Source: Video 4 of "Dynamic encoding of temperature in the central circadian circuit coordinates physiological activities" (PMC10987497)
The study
The authors image calcium in circadian clock neurons of living adult Drosophila by two-photon microscopy while a Peltier-driven metal fly plate changes the temperature of the saline and surrounding air, and ask how clock neurons handle temperature and how this relates to locomotion and sleep.

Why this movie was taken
To record two clock neuron groups, DN1a and DN3, together with walking during a night-time temperature change (ZT17-19). A head-fixed fly walks on an air-supported ball. DN1a (R23E05-GAL4) and most DN3 (DN3 split-GAL4) neurons express the calcium sensor GCaMP6s. Top left: fly and ball, with cyan marks in some frames (meaning not stated). Top right: pseudocolour GCaMP image, DN1a arrowed and DN3 labelled; no colour bar. Bottom left: GCaMP traces, DN1a in black, DN3 in blue. Bottom right: temperature (cooling step, about 24 to 18 °C in the matching figure, then return) and ball velocity; blue segments mark cooling. No clock or scale bar is visible in the frames supplied.

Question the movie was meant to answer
Do DN1a calcium, DN3 calcium and walking change when temperature is lowered and restored, and how do any changes relate in time?

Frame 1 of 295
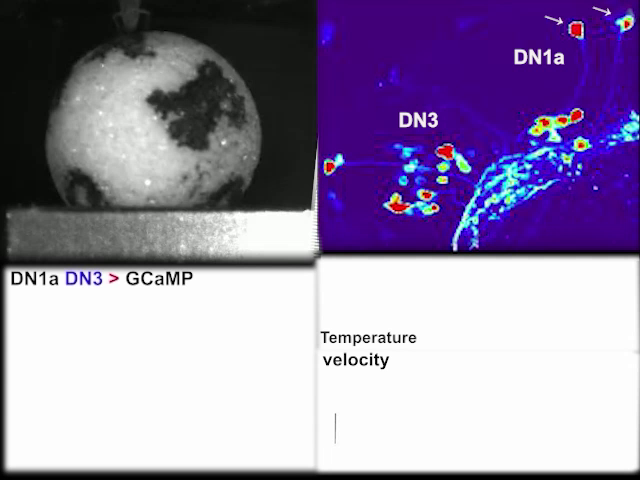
The clock network of this head-fixed fly is being read through calcium in two dorsal groups. DN1a are a pair of neurons per hemisphere, and DN3 are the most numerous clock cells, lying more laterally. Each cell runs its own molecular clock, but its firing also follows synaptic input. In other work, thermosensory projection neurons carry signals from cold and warm receptors in the antennae to the dorsal brain, where they reach DN1a, and cooling lowered DN1a activity. DN3 have been linked to sleep. The experiment tests whether the two groups respond alike to night-time cooling and rewarming, and whether walking changes with them.

At the start, GCaMP6s outlines both arrowed DN1a cell bodies, with thin neurites descending from them, and scattered DN3 cell bodies of very unequal signal. A dense band of fibres beside them probably includes DN3 projections, where much of their communication should occur. High signal in a soma may reflect resting calcium or simply more sensor, so only change within each cell will report activity. The calcium and temperature traces are still empty, and a single frame cannot show whether the fly is walking. This is presumably the warm baseline, before the cooling step.

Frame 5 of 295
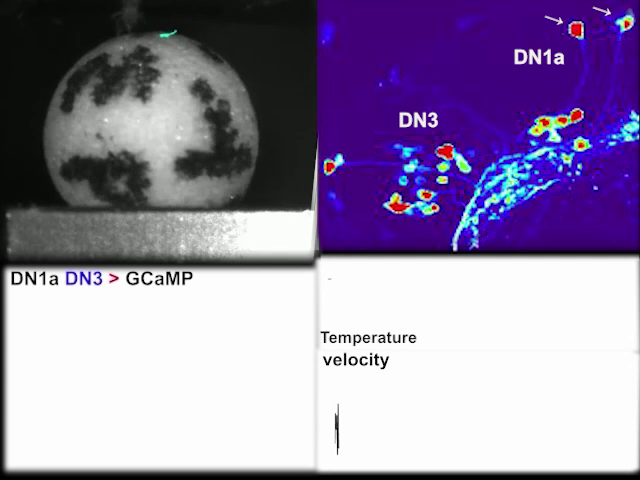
The fly is awake and walking before any cooling. Its legs are turning the ball, which shows a different face at each sampled moment, and the velocity trace is spreading into repeated swings. An air-supported ball can drift, but drift would not easily give such large, rapidly changing speeds. Flies at ZT17-19 often rest, so this walking may partly reflect arousal from being tethered and imaged. It gives a behavioural baseline: a later fall or rise in speed can be judged against a moving animal rather than a sleeping one.

The temperature trace has only just begun, as a short flat mark without the cooling colour, which supports the warm baseline. DN1a and DN3 cannot yet be judged. Their GCaMP6s image is the same held picture throughout, refreshed more slowly than the ball video, and the calcium traces are still empty, so nothing here says whether either group follows these steps.

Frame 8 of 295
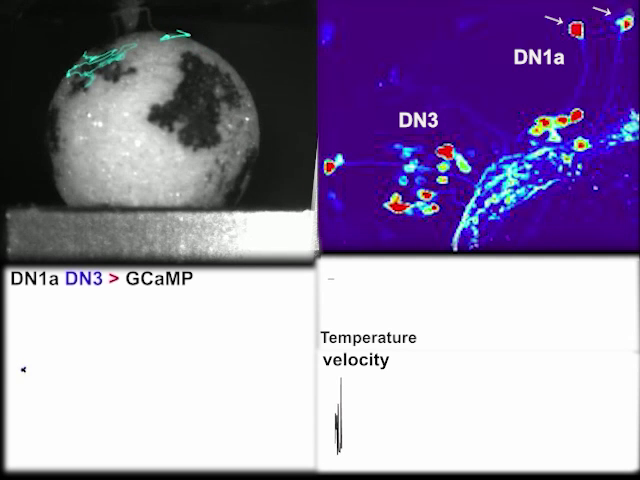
The fly walks in bursts rather than at a steady pace. Its speed falls to the low part of its range and then shoots to the highest peak so far, with the ball pattern smeared at one moment and a new face showing at the next. Such stop-and-go walking is normal in flies and is set by descending commands and leg circuits in the nerve cord. It occurs here while the temperature trace is still flat, so a single later burst cannot be credited to cooling; only a lasting shift in walking would count.

The first calcium values for DN1a and DN3 now appear, nearly on top of each other. This probably reflects a common normalised start rather than equal firing. They do not lengthen as velocity grows, and the GCaMP6s image is still the one first shown, because calcium is sampled only about once for every four steps of the ball video. GCaMP6s also decays over about a second or more. Neither group can therefore be linked to this burst or cleared of a part in it.

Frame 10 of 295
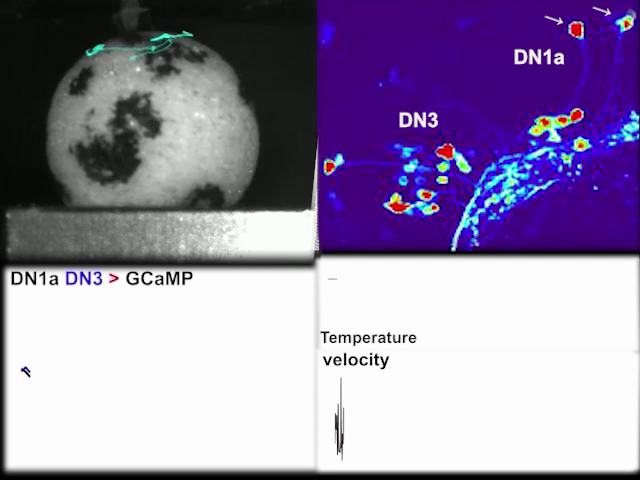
The fly slows almost to a pause and then sets off again, still without any temperature cue. Velocity drops to its lowest value so far while the ball turns only slightly, keeping the same patch in view, and then rebounds to a middling peak as a different face comes round. This extends the stop-and-go baseline: pauses as well as bursts arise from the fly's own motor drive, so a brief halt during cooling would not by itself be a response to cold.

DN1a and DN3 each add a short stretch of calcium trace, and the two stay close together, with a small rise and dip. Common input could move both groups, but a shift this small could equally be noise or slight brain movement as the fly walks. The cell bodies and fibres show no matching change in GCaMP6s signal, so neither group has yet departed from its warm baseline.

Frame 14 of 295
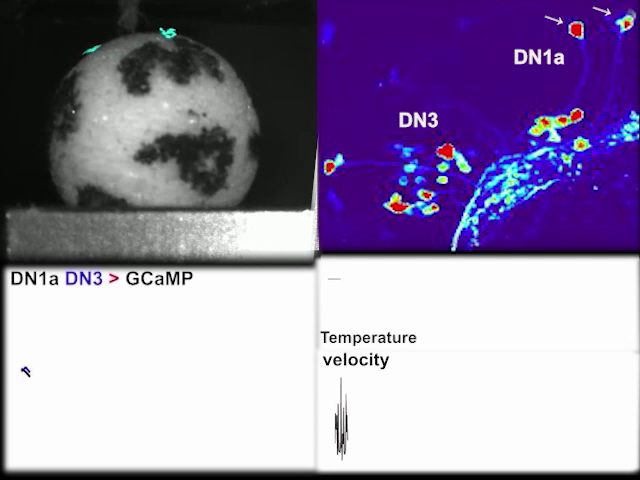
The fly makes another short walking burst and then eases off, so its stop-and-go baseline continues without a thermal trigger. Velocity first dips, then climbs to a peak above the last rebound but below the early maximum, and falls back. The ball agrees: it holds the same face at first, is smeared as the legs drive it fast, and is sharp again with a new face in view. A rise and fall this quick fits leg motor circuits being switched between bouts, rather than a slow change in arousal or sleep drive, which would probably shift the whole level of walking.

The temperature trace stays flat, so cooling has not begun. DN1a and DN3 gain no new trace values, but a refreshed GCaMP6s image shows several weaker DN3 somata slightly fainter, while DN1a and the fibres look much the same. This is a small change in one sample, well within what spontaneous input or slight brain movement could cause, so it cannot be tied to the burst.

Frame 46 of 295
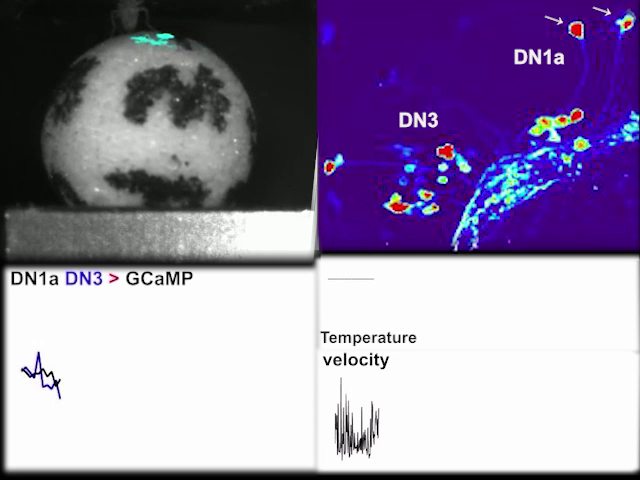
DN1a and DN3 part company while the fly is still warm. DN3 calcium rises sharply, falls back just as fast, then slides below its starting level, while DN1a wanders within a narrower range and ends only slightly lower. This weakens the earlier idea of common input moving both groups. DN3 probably receive fluctuating network input of their own. The lowest DN3 values are matched in the cells, where several weaker somata lose much of their GCaMP6s signal while both DN1a somata hold theirs. The brief spike is not: no DN3 soma brightens clearly with it, so brain movement or unseen cells may explain it.

The fly slows into a stretch of small bursts around the DN3 fall, then walks harder again as DN3 keeps declining. Calcium in DN3 therefore does not simply follow speed. With temperature flat throughout, these are spontaneous changes, and any cold response must be larger or longer-lasting than this drift to be convincing.

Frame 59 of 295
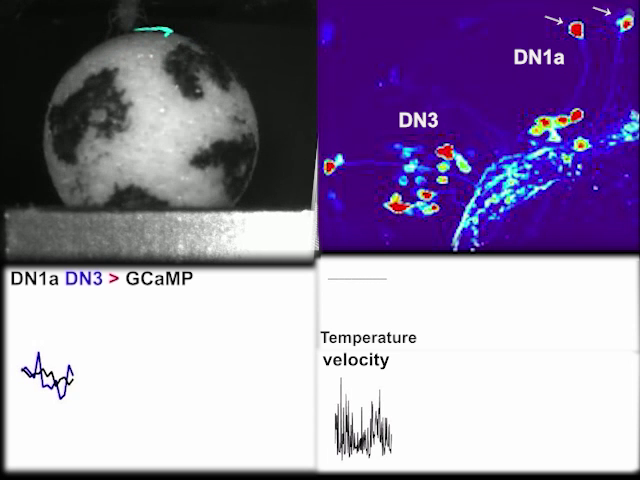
DN3 calcium rebounds without any thermal cue. The DN3 trace bottoms out, climbs steeply past its starting level and then eases back, while DN1a dips and recovers only slightly. Several of the weaker DN3 somata regain GCaMP6s signal, whereas the strongest ones and both DN1a somata look much the same. The earlier slide was therefore a reversible fluctuation rather than bleaching or a lasting decline. Recovery in several neighbouring cells probably reflects shared excitatory input or release from inhibition, though a small shift of the focal plane could also brighten them together.

The fly reaches another high speed peak and then drops to weaker bursts, still turning the ball to a new face at the end. DN3 rises roughly as this walking eases, so greater walking effort is unlikely to explain the rebound. One such pairing does not establish an inverse link. Temperature remains flat, which makes this swing part of the warm baseline variability of DN3.

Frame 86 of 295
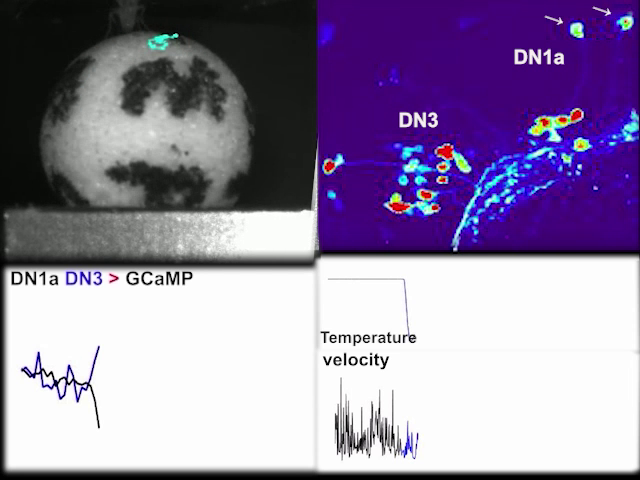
Cooling now drives the two clock groups in opposite directions. As temperature drops steeply, DN1a calcium plunges far below its warm range, and both DN1a somata and their neurites lose GCaMP6s signal. DN3 makes one more shallow dip while still warm, then climbs within about one calcium sample of the temperature drop. Several weaker somata strengthen together and another becomes visible near the most lateral cell. Bleaching or a general effect of cold on the sensor would not readily explain opposite changes. However, the fibre band dims in the same single step as the weaker DN3 somata brighten, so a small tilt in focus probably exaggerates the picture; the band may also contain fibres other than DN3 projections. DN1a are probably inhibited through the antennal cold pathway, while DN3 receive cold-driven excitation or lose inhibition. The DN3 peak only slightly exceeds its earlier spontaneous spike, so persistence matters.

The fly makes one more strong burst, and its speed then sinks while temperature is still flat, with the ball turning in short bouts and finally drifting slowly. Cold did not start this lull. It is not lasting quiescence either: as temperature falls, the legs again swing the ball to a new face, pause, and swing it again.

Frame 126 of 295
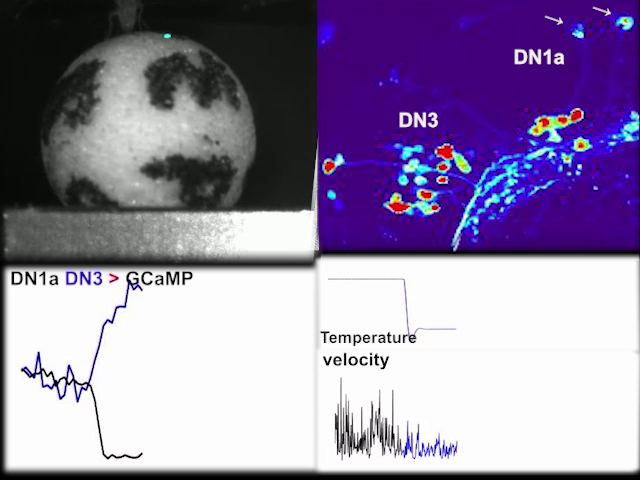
DN1a stay silenced while DN3 keep gaining calcium in the cold. Temperature undershoots, recovers slightly and holds; DN1a calcium hits a floor early and stays there. The arrowed soma nearer DN3 fades to a small remnant, while its partner dims less. A floor that outlasts the temperature drop fits tonic inhibition: in other work, projection neurons that report prolonged cold feed DN1a (PMC11611155), and low temperature inhibits these cells (PMC12361518).

DN3 calcium climbs in steps, well beyond its warm spike, and only near the end levels off with a small dip. Several weaker DN3 somata look brighter, and a thin process running toward the fibre band becomes clearer. This slower, continuing rise suggests network build-up, perhaps partly release from DN1a-related inhibition, though direct cold-driven excitation remains possible.

The fly has now almost stopped walking: apart from one or two small turns the ball keeps nearly the same face, and velocity shrinks to low jitter. Its speed had already sagged before cooling, but it was still turning the ball in bouts as temperature fell, and only now is it lastingly still. Cold may therefore deepen and prolong a lull rather than create it; chilled muscle could also contribute, and quiescence alone does not prove sleep.

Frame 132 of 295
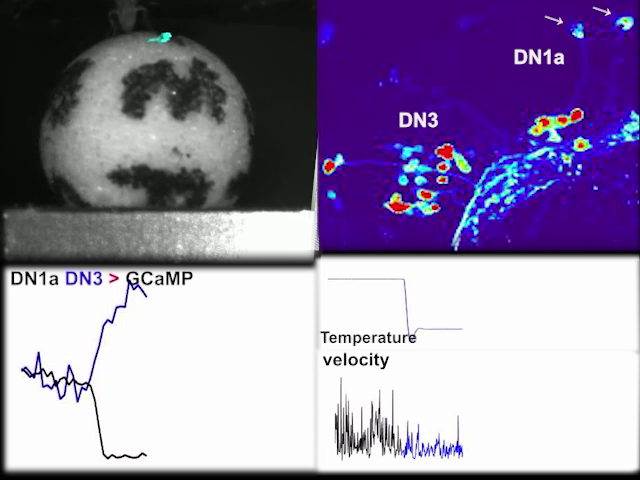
The fly breaks its cold-period quiescence with one brief movement, then becomes still again. Velocity jumps to its highest value since cooling began as the ball turns to one side. The ball then holds almost the same face before a small further turn. The motor system can therefore still produce a fast movement in the cold, so chilled muscle alone is unlikely to explain the low walking. The isolated spike could be a short step bout or a postural adjustment; it shows the fly was not continuously immobile, but does not settle whether it was asleep before.

DN3 calcium eases further from its peak but remains far above its warm range, and several weaker DN3 somata dim slightly with it; DN1a makes only a tiny bump at its floor. The DN3 dip appears after the movement, but it continues an earlier wobble, so the two need not be linked. With temperature steady, the opposed cold states persist, probably under continuing cold input.

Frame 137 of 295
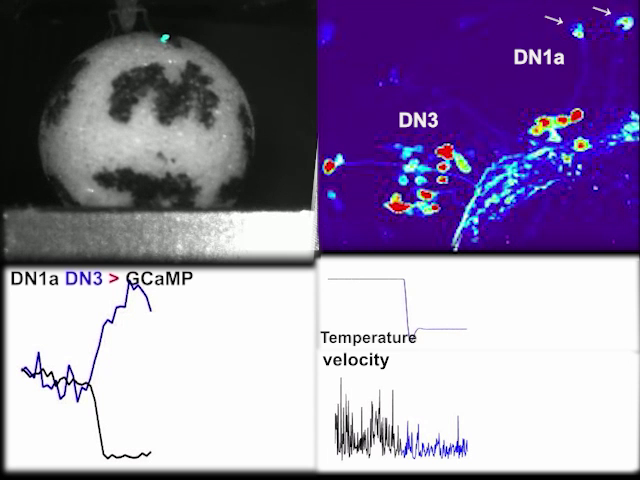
DN3 calcium is now clearly falling while the cold holds steady, so its response is not keeping pace with temperature. The DN3 trace drops more steeply than before and has lost roughly a quarter of its cold-driven rise, though it remains well above every warm value. Several weaker DN3 somata are also a little fainter than at the peak, which supports a real decline. This goes beyond the wobble described earlier and may be the start of adaptation, in DN3 themselves or in phasic cold input. However, the drop is no bigger than DN3's warm swings, so a spontaneous fluctuation remains possible.

DN1a stay at their floor with only a tiny wobble, which fits continued tonic inhibition. DN3 falling without DN1a recovery means that DN3 calcium is not simply a mirror image of DN1a, so release from DN1a-related inhibition cannot be the whole explanation.

The fly stays nearly still: the ball creeps only slightly and velocity remains low. Its quiescence therefore does not lift as soon as DN3 calcium begins to fall.

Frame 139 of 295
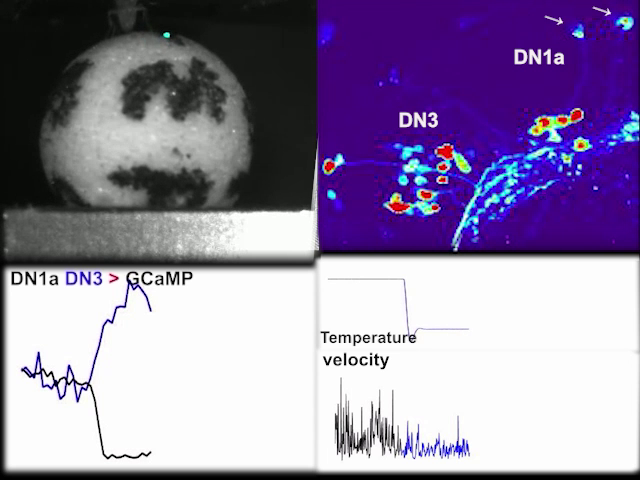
The fly makes only a slight movement and stays in its low-activity cold state. The ball is still at first and then turns a little to one side, keeping the same pattern in view, while velocity stays within the low jitter seen since walking subsided. A small leg push or postural adjustment could do this, as could passive drift of the ball on its air cushion. Either way it falls well short of the warm walking bouts and of the single fast movement made earlier in the cold, so walking has not resumed.

Temperature is steady, and neither DN1a nor DN3 gains a clear new calcium value. GCaMP6s in their somata and in the fibre band looks unchanged. This small movement therefore cannot be linked to either group, and whether the DN3 fall is adaptation or a passing fluctuation remains open.

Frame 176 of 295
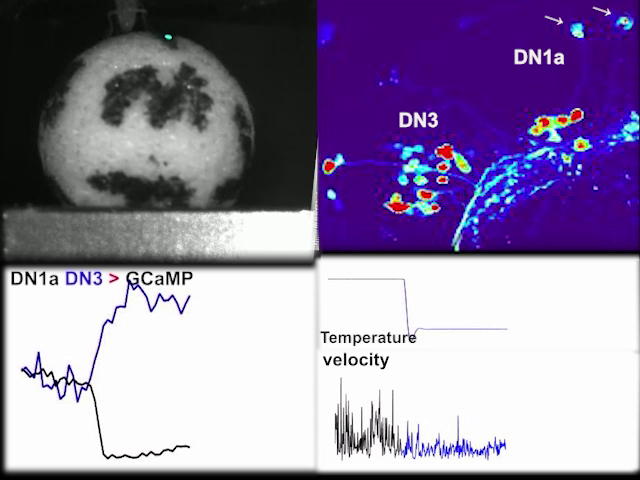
DN3 settle into a fluctuating plateau in the cold rather than continuing to decline. Their calcium rebounds, then swings up and down with no clear further downward trend over this stretch, staying somewhat below its peak but far above every warm value. The earlier fall was therefore mostly a passing fluctuation, with at most partial adaptation. Swings of this size also occurred in the warm, so DN3 probably keep their own variable network input on top of a sustained cold-driven elevation.

DN1a calcium creeps upward from its floor, regaining about a seventh of what it lost. The arrowed soma nearer DN3 almost disappears and then slowly fills again, while its partner does not brighten. With temperature flat, this could be slow fading of cold inhibition or a DN1a adjustment to it. Because the two somata differ and the trace shows no matching dip, focal drift probably contributes. DN1a remain strongly suppressed.

The fly remains quiescent: the ball shifts only slowly and slightly, which could be passive drift. Velocity edges up at the end without reaching the warm bursts, so walking has not clearly resumed.

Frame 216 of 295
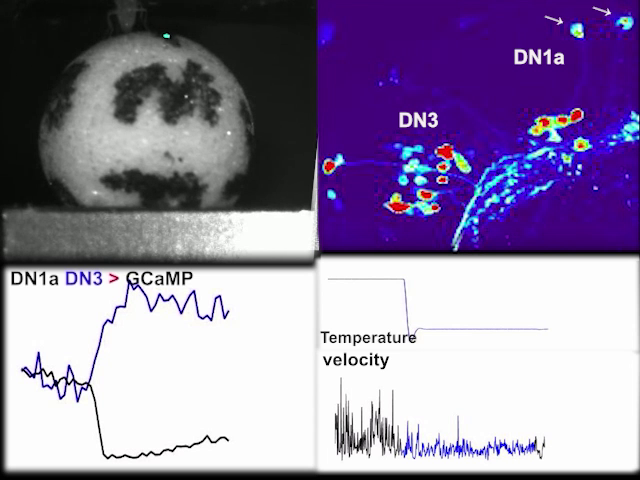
DN1a are slowly escaping their cold suppression without any rewarming. Their calcium keeps creeping up, reaches a small bump and then wavers, having now regained roughly a quarter of the loss; both somata look slightly fuller and their descending neurites are faintly clearer. With temperature flat, this probably reflects fading of cold-driven inhibition or adjustment within DN1a, though slow focal drift remains possible.

DN3 still swing widely far above their warm range, but successive highs and lows slip a little, so the plateau is now sagging slightly. Partial adaptation may underlie the swings. The DN1a bump falls near a DN3 low, which hints at opposition but is only one pairing.

The fly remains quiescent, with the ball rocking slightly and velocity staying low. The velocity trace loses its cooling marking at the end while plotted temperature is still cold, so these traces do not mark the cooling period identically. Neither group nor walking yet shows a response to rewarming.

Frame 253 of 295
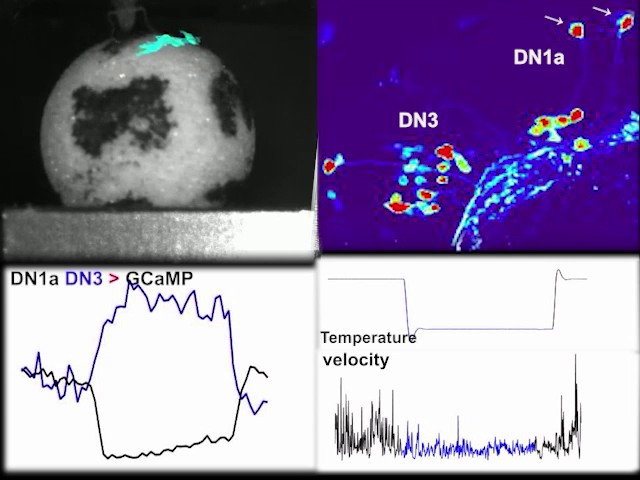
Rewarming releases both clock groups from their cold states, again in opposite directions. DN3 calcium collapses first, about one calcium sample before the plotted temperature leaves its cold level, which probably reflects imperfect alignment of the traces. As temperature climbs, DN1a calcium rises from its partly recovered floor to about its starting level, and both somata regain strong GCaMP6s signal. DN3 dips slightly below its warm range and partly rebounds. Its weaker somata lose only about half of their cold brightening and the fibre band stays dim, so a small lasting change of focus probably adds to the image. DN1a recovery makes bleaching or damage unlikely as the cause of its silencing. DN1a are probably freed from tonic cold inhibition, while DN3 lose cold-driven input; a brief warm overshoot may contribute to the DN3 undershoot. The DN3 fall is much quicker than its stepwise rise in the cold, which fits sudden withdrawal of sustained drive.

Walking returns later. The ball keeps the same face while both calcium traces reverse, jumps once as DN1a nears its warm level, then turns continually to new faces as velocity bursts reappear, reaching the highest peak of the record. Clock neuron changes thus appear before renewed walking by a few frames, a lag close to the alignment error. Walking is unlikely to have triggered them, but warming muscle or other thermosensory circuits could also restart locomotion.

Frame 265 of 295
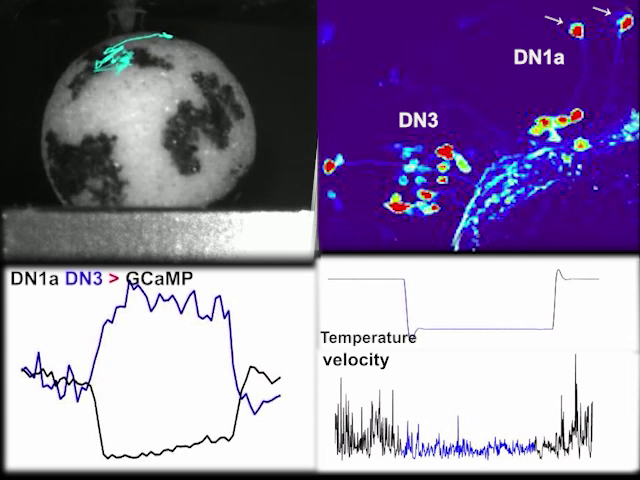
Both clock groups are settling back into their warm states now that temperature is flat at its starting level. DN1a calcium eases off its rewarming peak, dips to about where it stood just before cooling, and turns up slightly. DN3 recovers further from its undershoot into its earlier warm range, so the gap between the groups narrows. The DN1a peak and DN3 undershoot were therefore transient; they could reflect rebound after the cold-driven inputs were withdrawn, or a response to the brief warm overshoot, which this single trial cannot separate. GCaMP6s in the somata shows no clear further change, as expected for such small shifts.

The fly keeps walking in bursts. It turns the ball one way, then back, pauses with the same face in view, and sets off again to a new one. Velocity stays below the recent record peak but well above the cold-period jitter, resembling the warm baseline. Renewed walking is thus more than one isolated burst, and it continues while DN1a falls and DN3 rises, so neither group tracks walking moment by moment.

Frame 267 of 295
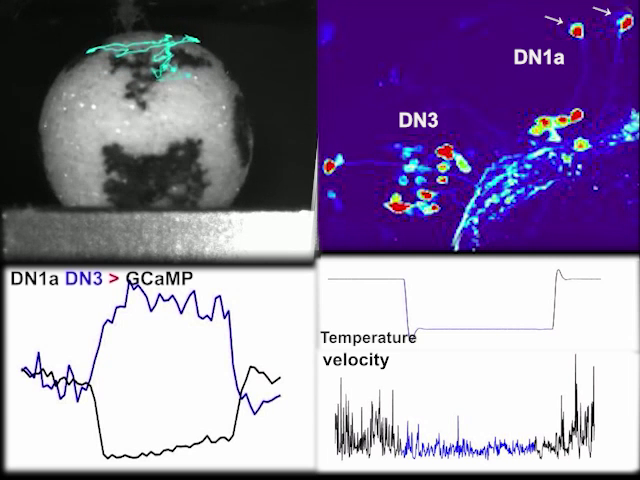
The fly makes one of its strongest walking bursts well after rewarming has finished. Velocity shoots up to the second-highest peak of the record, above anything seen before cooling, and the legs drive the ball so far that each sampled moment shows a different face. Temperature has already settled at its starting level, so neither the temperature climb nor its brief overshoot triggers this burst directly. Leg motor circuits are probably switching between bouts as they did in the warm baseline.

Two peaks since rewarming now exceed the pre-cooling maximum, so my earlier comparison with the warm baseline may understate how vigorous this walking is. It could be a rebound after the long quiescence, or heightened arousal from the temperature change, but a few peaks in one fly cannot separate these from chance.

DN1a and DN3 gain no clear new calcium values, and GCaMP6s in their somata looks unchanged, so this burst cannot be linked to either group.

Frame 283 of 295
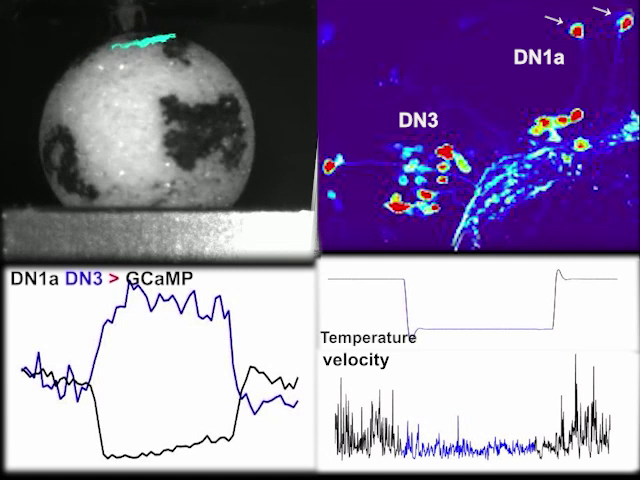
DN1a and DN3 now hover in the warm without the opposition that cold imposed. Both calcium traces dip slightly and turn up again, DN1a staying near its pre-cooling level and DN3 near the low edge of its earlier warm range. Several weaker DN3 somata fade briefly at about their trace low and then recover. With temperature flat, this is probably ongoing network input or noise, and small brain movement could shift both groups together. DN3 has stopped climbing from its undershoot, so the narrowing gap I noted earlier has not closed; a lingering after-effect of cold and ordinary warm variability both remain possible. Both DN1a somata look much the same.

The fly's vigorous walking eases to weaker bursts, still mostly above its cold-period jitter. It briefly holds almost the same face of the ball, then swings the pattern progressively to one side, which suggests a turning bout. The strong bursts after rewarming were thus not sustained, which fits stop-and-go walking or a waning rebound, without any large change in either clock group.

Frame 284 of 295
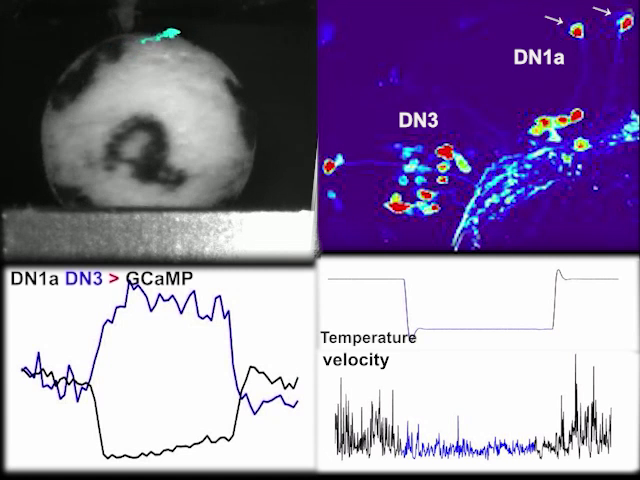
The fly keeps walking, probably continuing the turn it had begun. Its legs carry the ball sideways far enough to bring a ring-shaped mark from the edge to the middle, and the mark is slightly smeared, so the ball is still moving as it is sampled. The newest velocity values reach a middling peak, about as high as the single fast movement made in the cold, but well below the strong bursts after rewarming. The easing noted earlier is therefore not a return to quiescence. Unequal stepping on the two sides of the body, set by descending steering commands, would rotate the ball this way.

Temperature stays flat, DN1a and DN3 gain no clear new calcium values, and GCaMP6s in their somata and fibres looks unchanged. This turn needs no thermal trigger and cannot be linked to either clock group; calcium is sampled too slowly to test so brief a movement.

